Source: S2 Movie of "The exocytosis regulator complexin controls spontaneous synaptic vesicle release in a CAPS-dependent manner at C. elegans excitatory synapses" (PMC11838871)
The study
The authors ask what two conserved regulators of synaptic vesicle release, complexin (CPX-1) and CAPS (UNC-31), do at excitatory (cholinergic) and inhibitory (GABAergic) neuromuscular junctions of the nematode Caenorhabditis elegans. They compare mutants by behaviour and by electrical recording from body wall muscle.

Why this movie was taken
It is one of a set of free-moving videos, one per genotype, on body curvature and motility. All worms here are cpx-1(ok1552), a null mutant in which a large part of the complexin gene is deleted. Single panel, dark worms on a pale background, no fluorescent marker; about 18 worms are in view. The methods describe L4-stage hermaphrodites on agar plates with a thin bacterial lawn, filmed at 10 frames per second for 20 s, but with one worm per plate, so it is unsure how far those details apply to this group view. The printed clock runs from 0.0 to 19.9 s; the file plays at 4× speed. No scale bar is visible.

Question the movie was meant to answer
What body posture do worms lacking complexin hold, and how do they move when left to move freely?

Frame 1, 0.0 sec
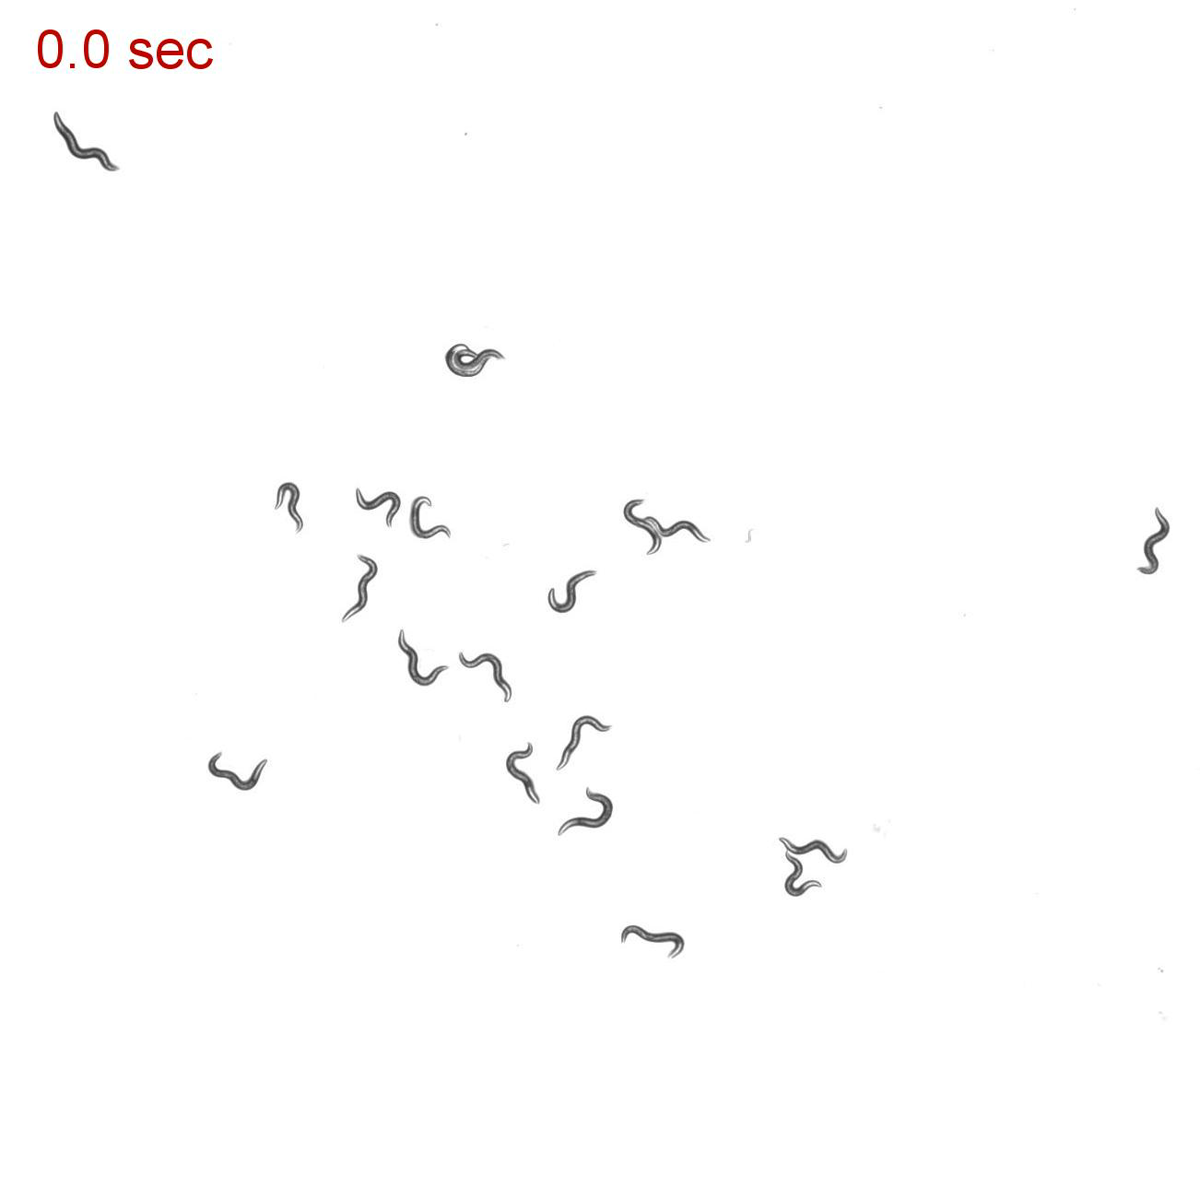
Each worm bends because its motor neurons contract body wall muscle on one side, dorsal or ventral, while the opposite side relaxes. Cholinergic neurons release acetylcholine to excite muscle and also drive GABAergic neurons, which inhibit the muscle across the body. Passed along the body, this alternation makes the travelling wave that pushes the worm over agar. Bend depth and rhythm therefore depend partly on the balance and timing of vesicle release at both kinds of neuromuscular junction.

Complexin binds the SNARE complex that fuses vesicles. Earlier work in worms found that it restrains spontaneous fusion and supports release triggered by calcium, so its loss raises the leak of transmitter while weakening the response to nerve activity (PMC5445133, PMC13252612). These null mutants test what that does to posture and movement.

At the start, the muscles are clearly able to contract: almost every worm holds one or more bends, none lies straight or limp. Many bends are deep, giving hooks and U shapes, and apart from the main group two worms lie curled together, overlapping around one small loop; a few keep shallower, more regular waves. Deep bending would fit excess or poorly opposed excitation, but a tight curl could also be a normal turn, and without wild type or motion a single frame cannot decide.

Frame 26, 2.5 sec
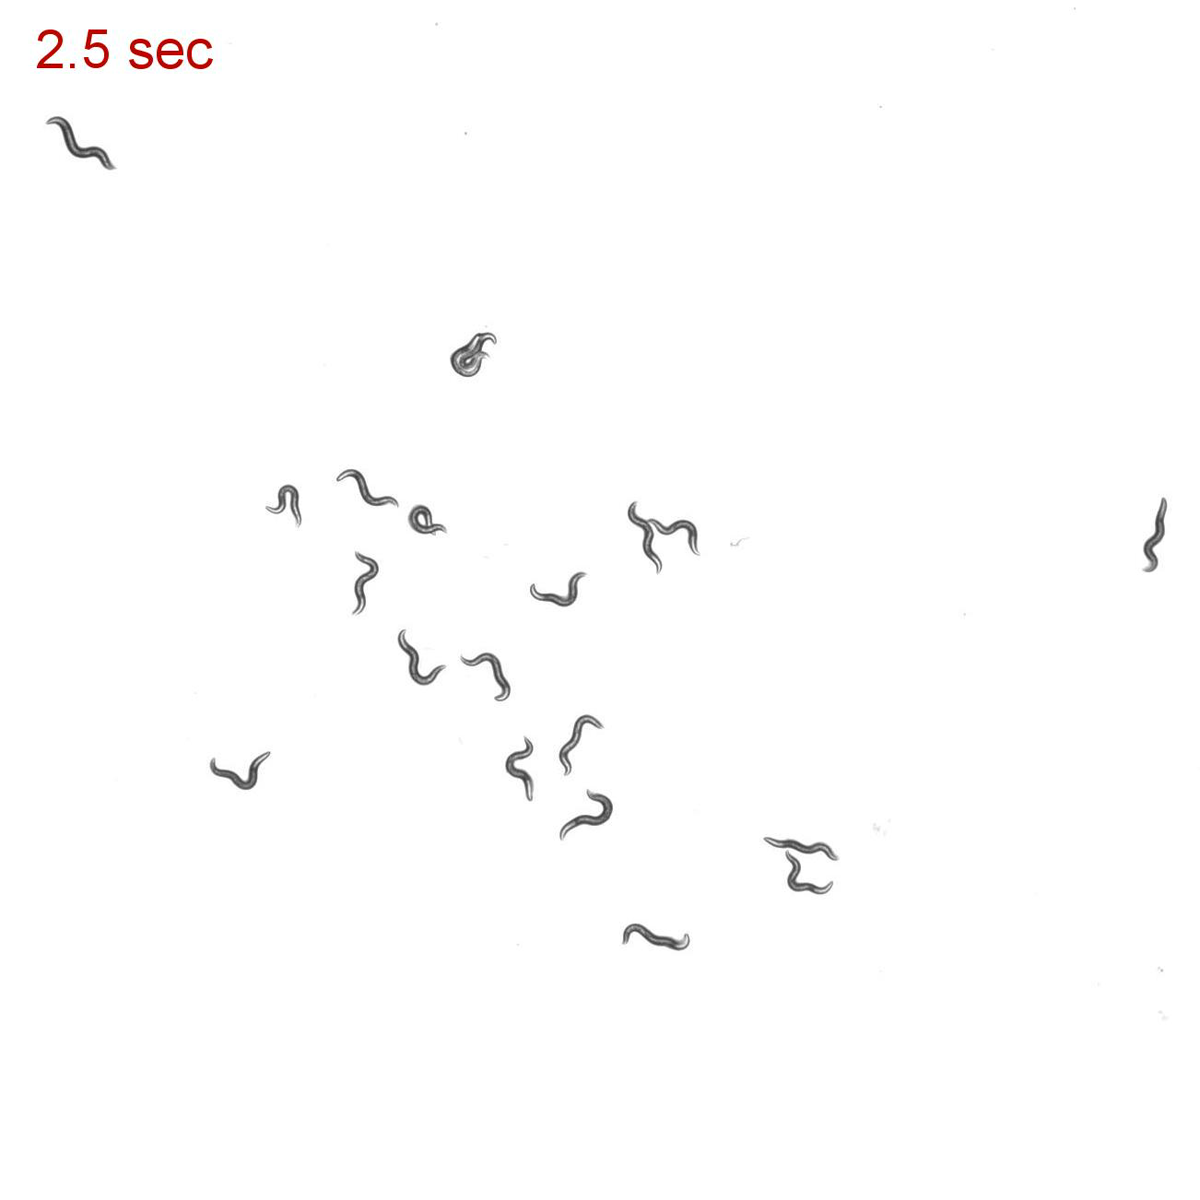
Bending is active here but turns into little travel. Over 2.5 s the motor neurons still pass excitation from one side to the other: one worm's hooked head first curls further in, then swings out and bends the other way, and its neighbour unfolds from a tight zigzag into a shallow S. Even that neighbour, the liveliest of the separate worms, advances only about a quarter of a body length. Several others keep almost the same mid-body bends and move mainly the head, the paler end.

Slow progress with deep bends persisting would fit strong resting muscle tone and weak activity-driven release, as expected without complexin, although worms dwelling on food also slow down.

One C-shaped worm contracts further along its inner side, closing into a ring by about 1.7 s; its head then crosses the body while its tail barely shifts. In the curled pair, two heads emerge side by side by about 1.2 s. One slides outward and bends, so that worm is crawling out, while the other worm stays looped. Either curl could be a turn; whether and how quickly the loops reopen will help separate turning from sustained, poorly opposed contraction.

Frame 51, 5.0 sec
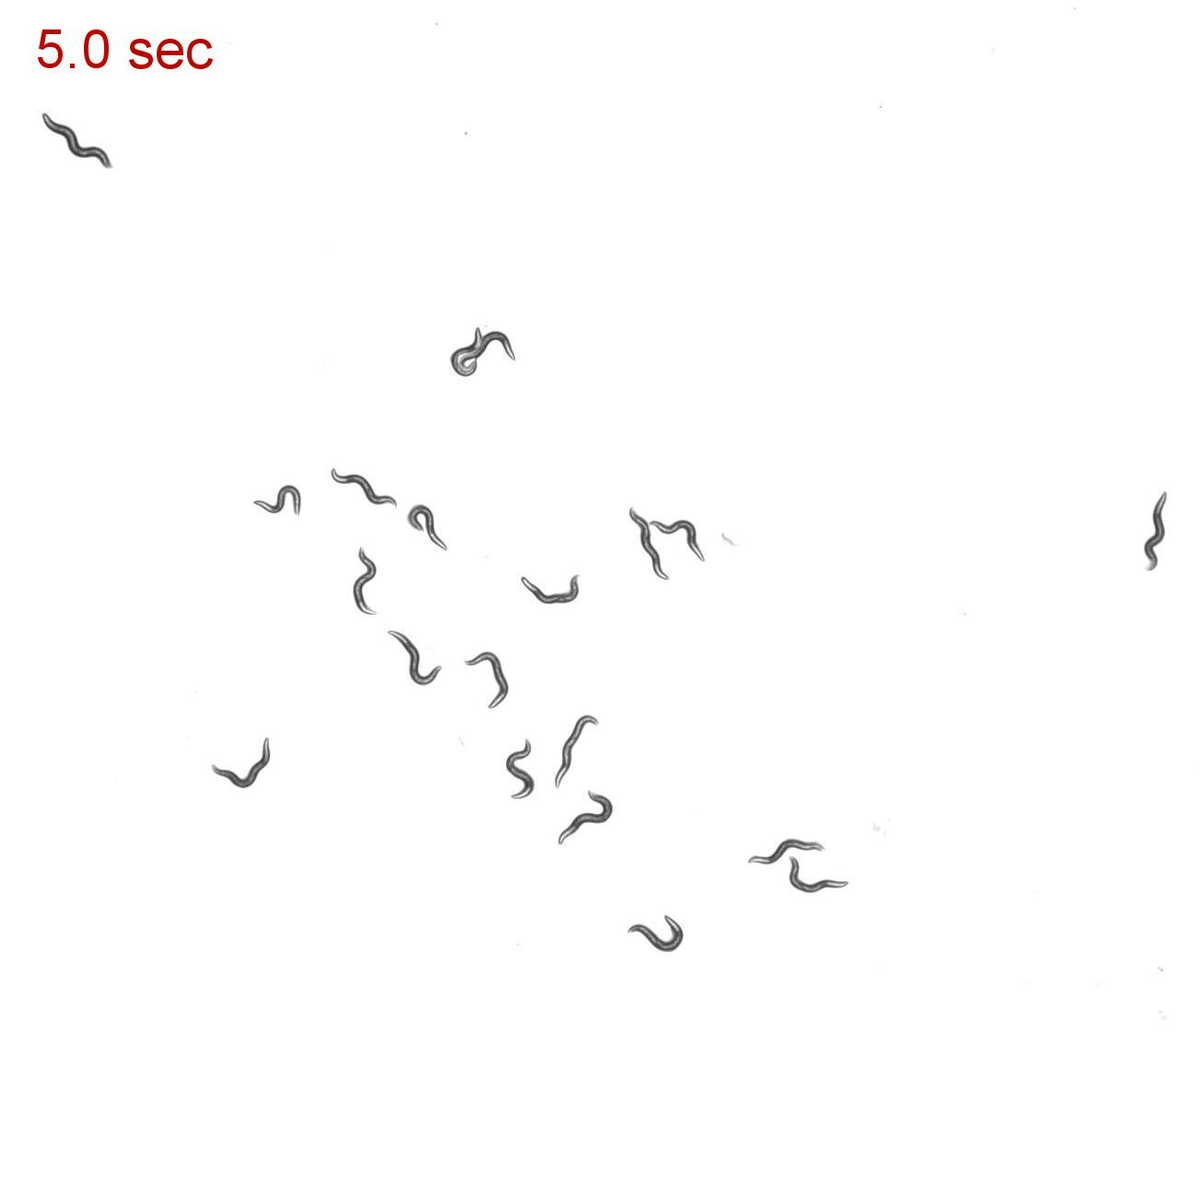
Deep curls can relax here, which argues against locked contraction. In the ring formed by about 1.7 s, the head slides out straight from near 4 s while the tail is drawn back; by 5 s they no longer cross and only a hook remains. The loop was therefore closed for about 3 s. In the curled pair, one worm pushes more of its body out of the shared loop, its head straightening and then bending again, while its partner stays curled with only its head poking out. The first looks like an ordinary exit from a turn, and a few seconds is not clearly abnormal without wild type.

A third worm now deepens a small hook at its head into a broad U, so new deep bends are still being made.

Elsewhere, the head swings repeatedly while the mid-body bend stays nearly in place; travel is again a fraction of a body length. Motor output to the head therefore works, but the alternation seems to pass backward slowly. Weak evoked release could cause this, yet slow dwelling on food would look similar.

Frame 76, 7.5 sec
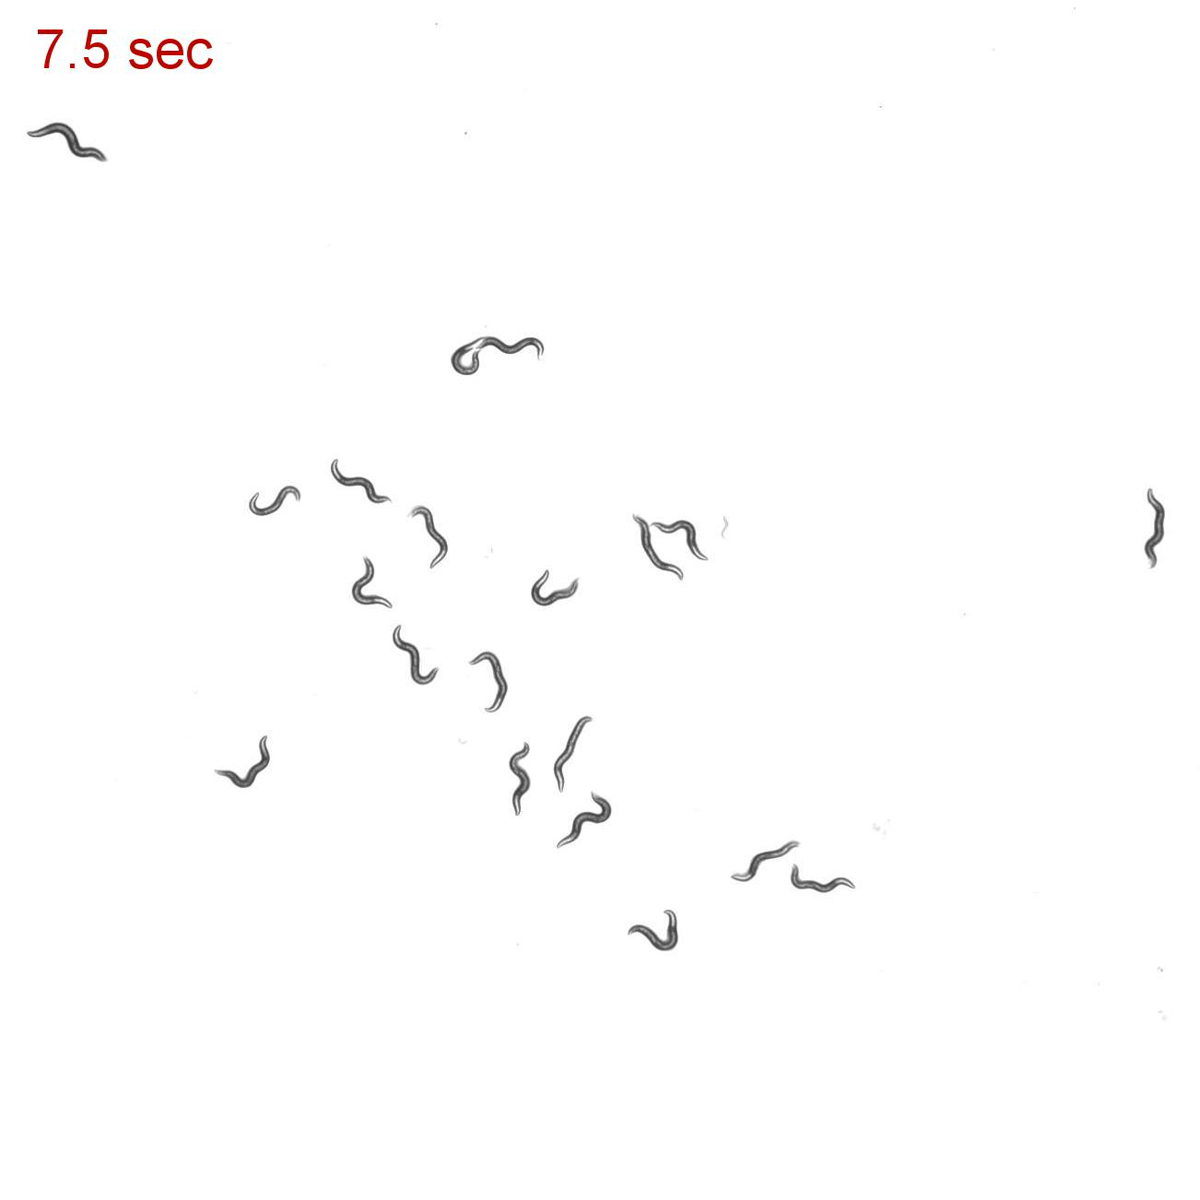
The travelling wave works in the worm leaving the shared coil. Over 2.5 s its head straightens, bends the other way and hooks back, adding about one undulation, while the rest of its body is drawn out behind. Its partner stays almost in place: its head still projects to one side and its loop persists, so in that worm the deep contraction is not visibly moving along the body. Two neighbours thus behave very differently, one passing bends along and one holding a bend.

The former ring opens into a shallow S by about 6.7 s, about 2 s after its ends uncrossed, its hook now left at the tail as the body slides forward. That further supports a turn and exit.

New deep bends still form: one broad U curls its head into a tight hook while its tail barely moves. Several neighbours hold their bends and shift only their heads, though the liveliest advance about a quarter to a third of a body length. So alternation can travel without complexin, but unevenly between worms; impaired evoked release or dwelling on food could both explain the slower ones.

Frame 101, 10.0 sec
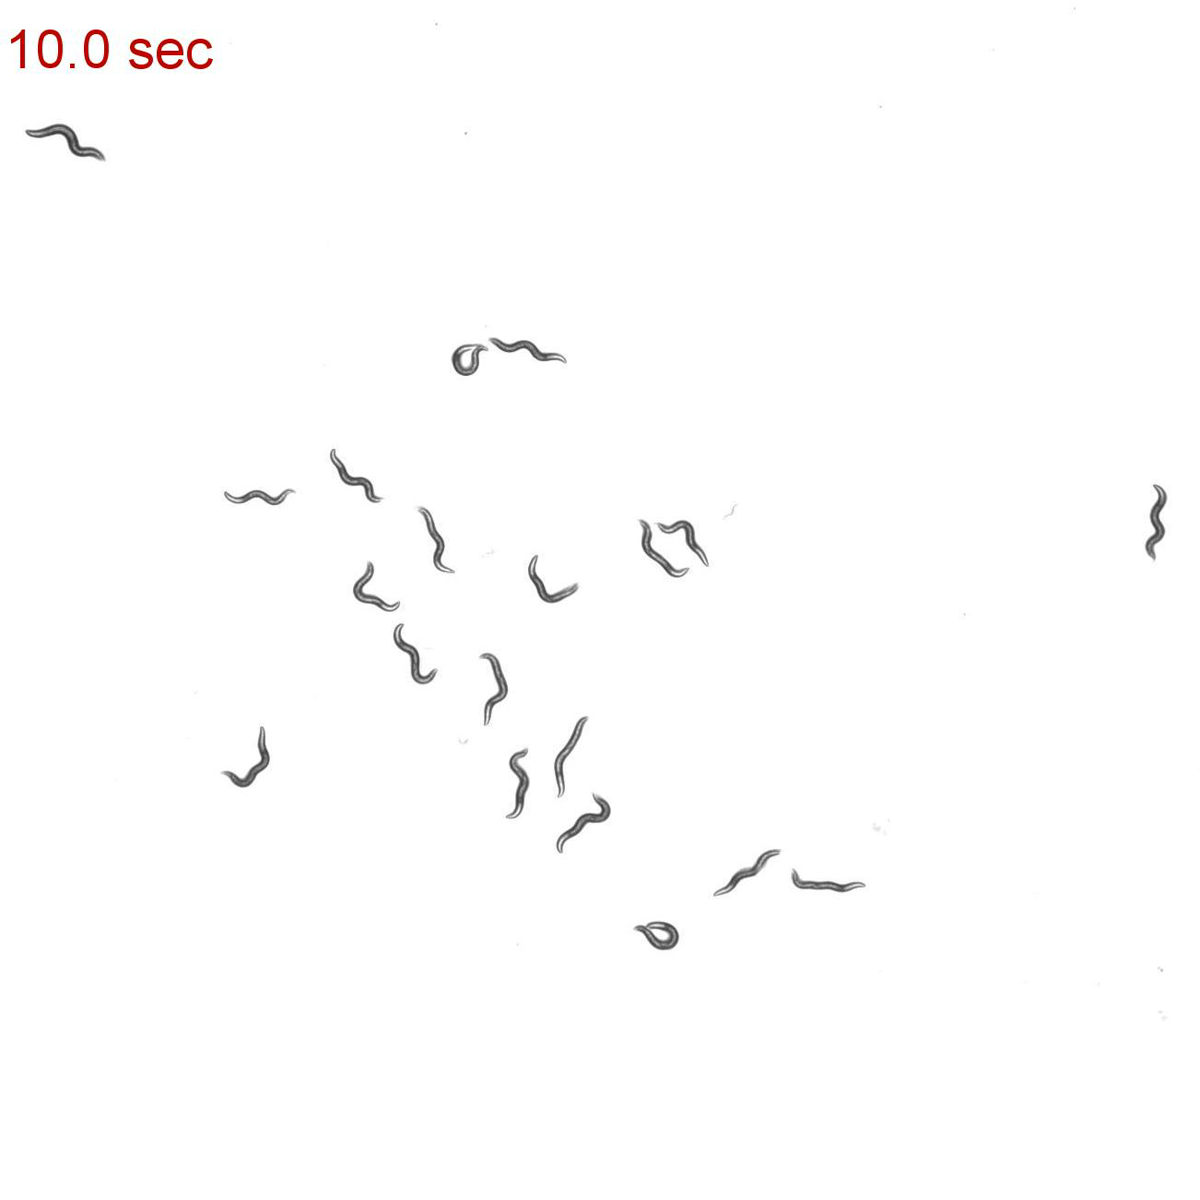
A worm lacking complexin keeps itself tightly coiled here while its former partner crawls away. The two lose contact near 9 s, leaving a gap between the loop and the wavy body beside it. The partner goes on passing bends along its body, so two worms of one genotype, starting from the same curl, end up with very different motor output.

The loop has barely changed over these 2.5 s and has probably lasted since the start. Sustained, poorly opposed contraction is possible, though a worm resting curled would look the same.

Below the main group, another worm bends its hooked head round into a ring by about 8.8 s and still holds it. A third worm opens its deep hook into an L, and the freed partner advances about a fifth of a body length. Deep bends thus form and relax in some animals, while several others, including the one alone in the far corner, hardly change posture. Activity-driven muscle output works, but it yields little travel.

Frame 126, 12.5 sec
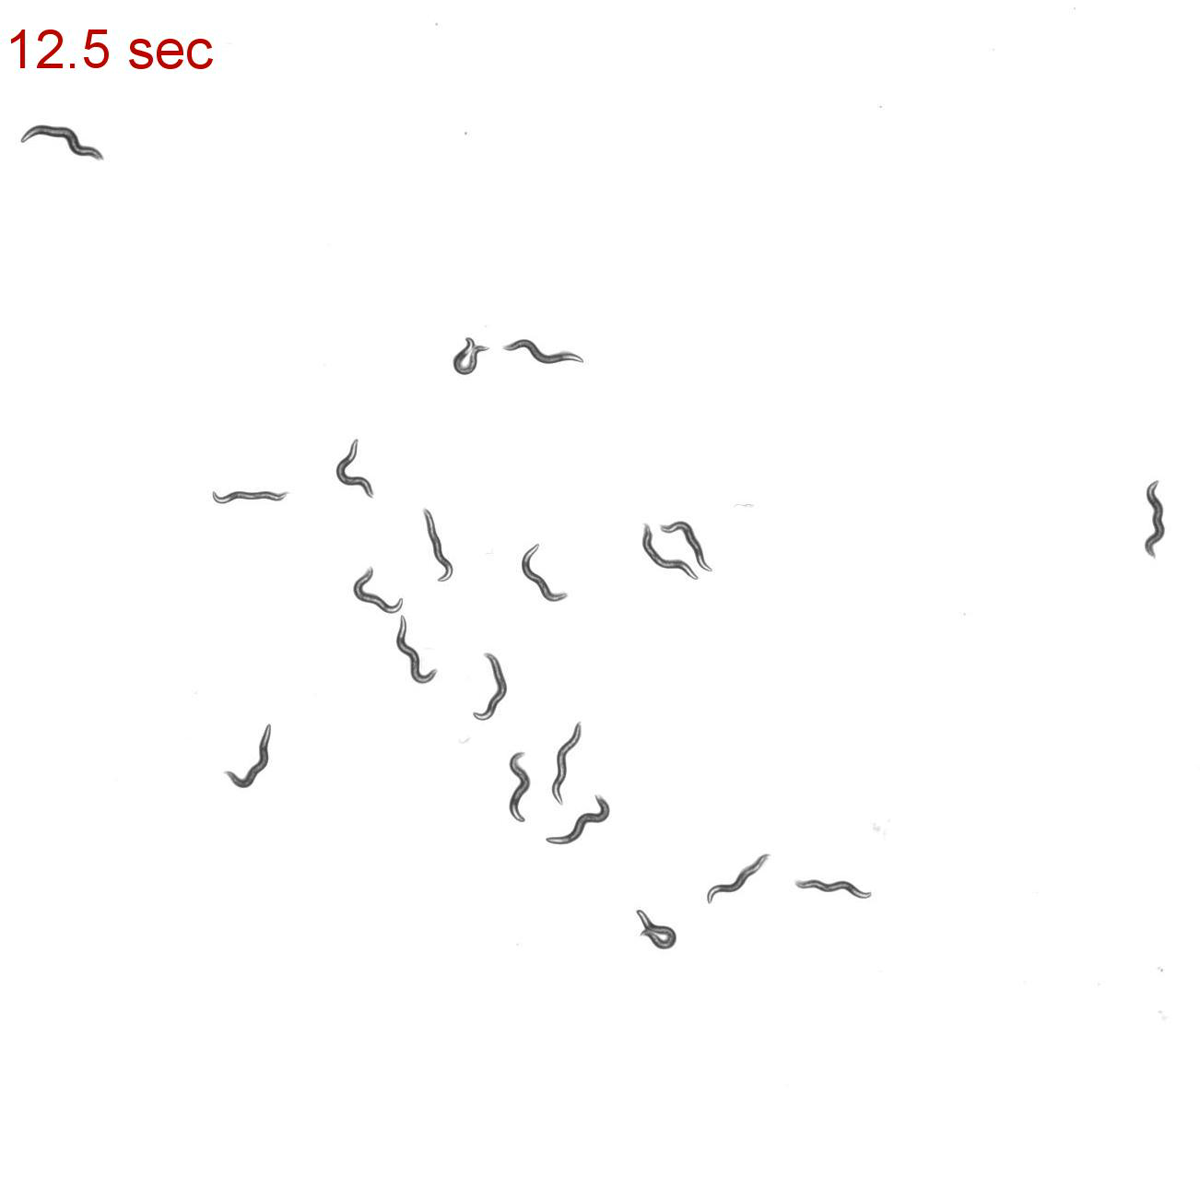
The deep contractions in these worms can relax or move along the body, so complexin loss has not locked the muscle. The ring that closed by about 8.8 s is opening: from roughly 11.2 s one end pushes out past the crossing point, and it now lies straight beyond a smaller loop. The earlier ring opened the same way, which again suggests a turn and its exit.

Near the upper loop, another worm curls one end into a hook by about 11.5 s, then swings that tip the other way, leaving the deep bend nearer mid-body. Its other end is drawn forward, so here alternation probably passes from head to tail. The former L relaxes into a shallow S.

The long-lasting coil is not inert either: its tips now cross and the loop narrows, though it stays closed. Travel remains at most about a quarter of a body length, and several worms move only their tips. Weak or poorly timed evoked release could explain this; so could dwelling.

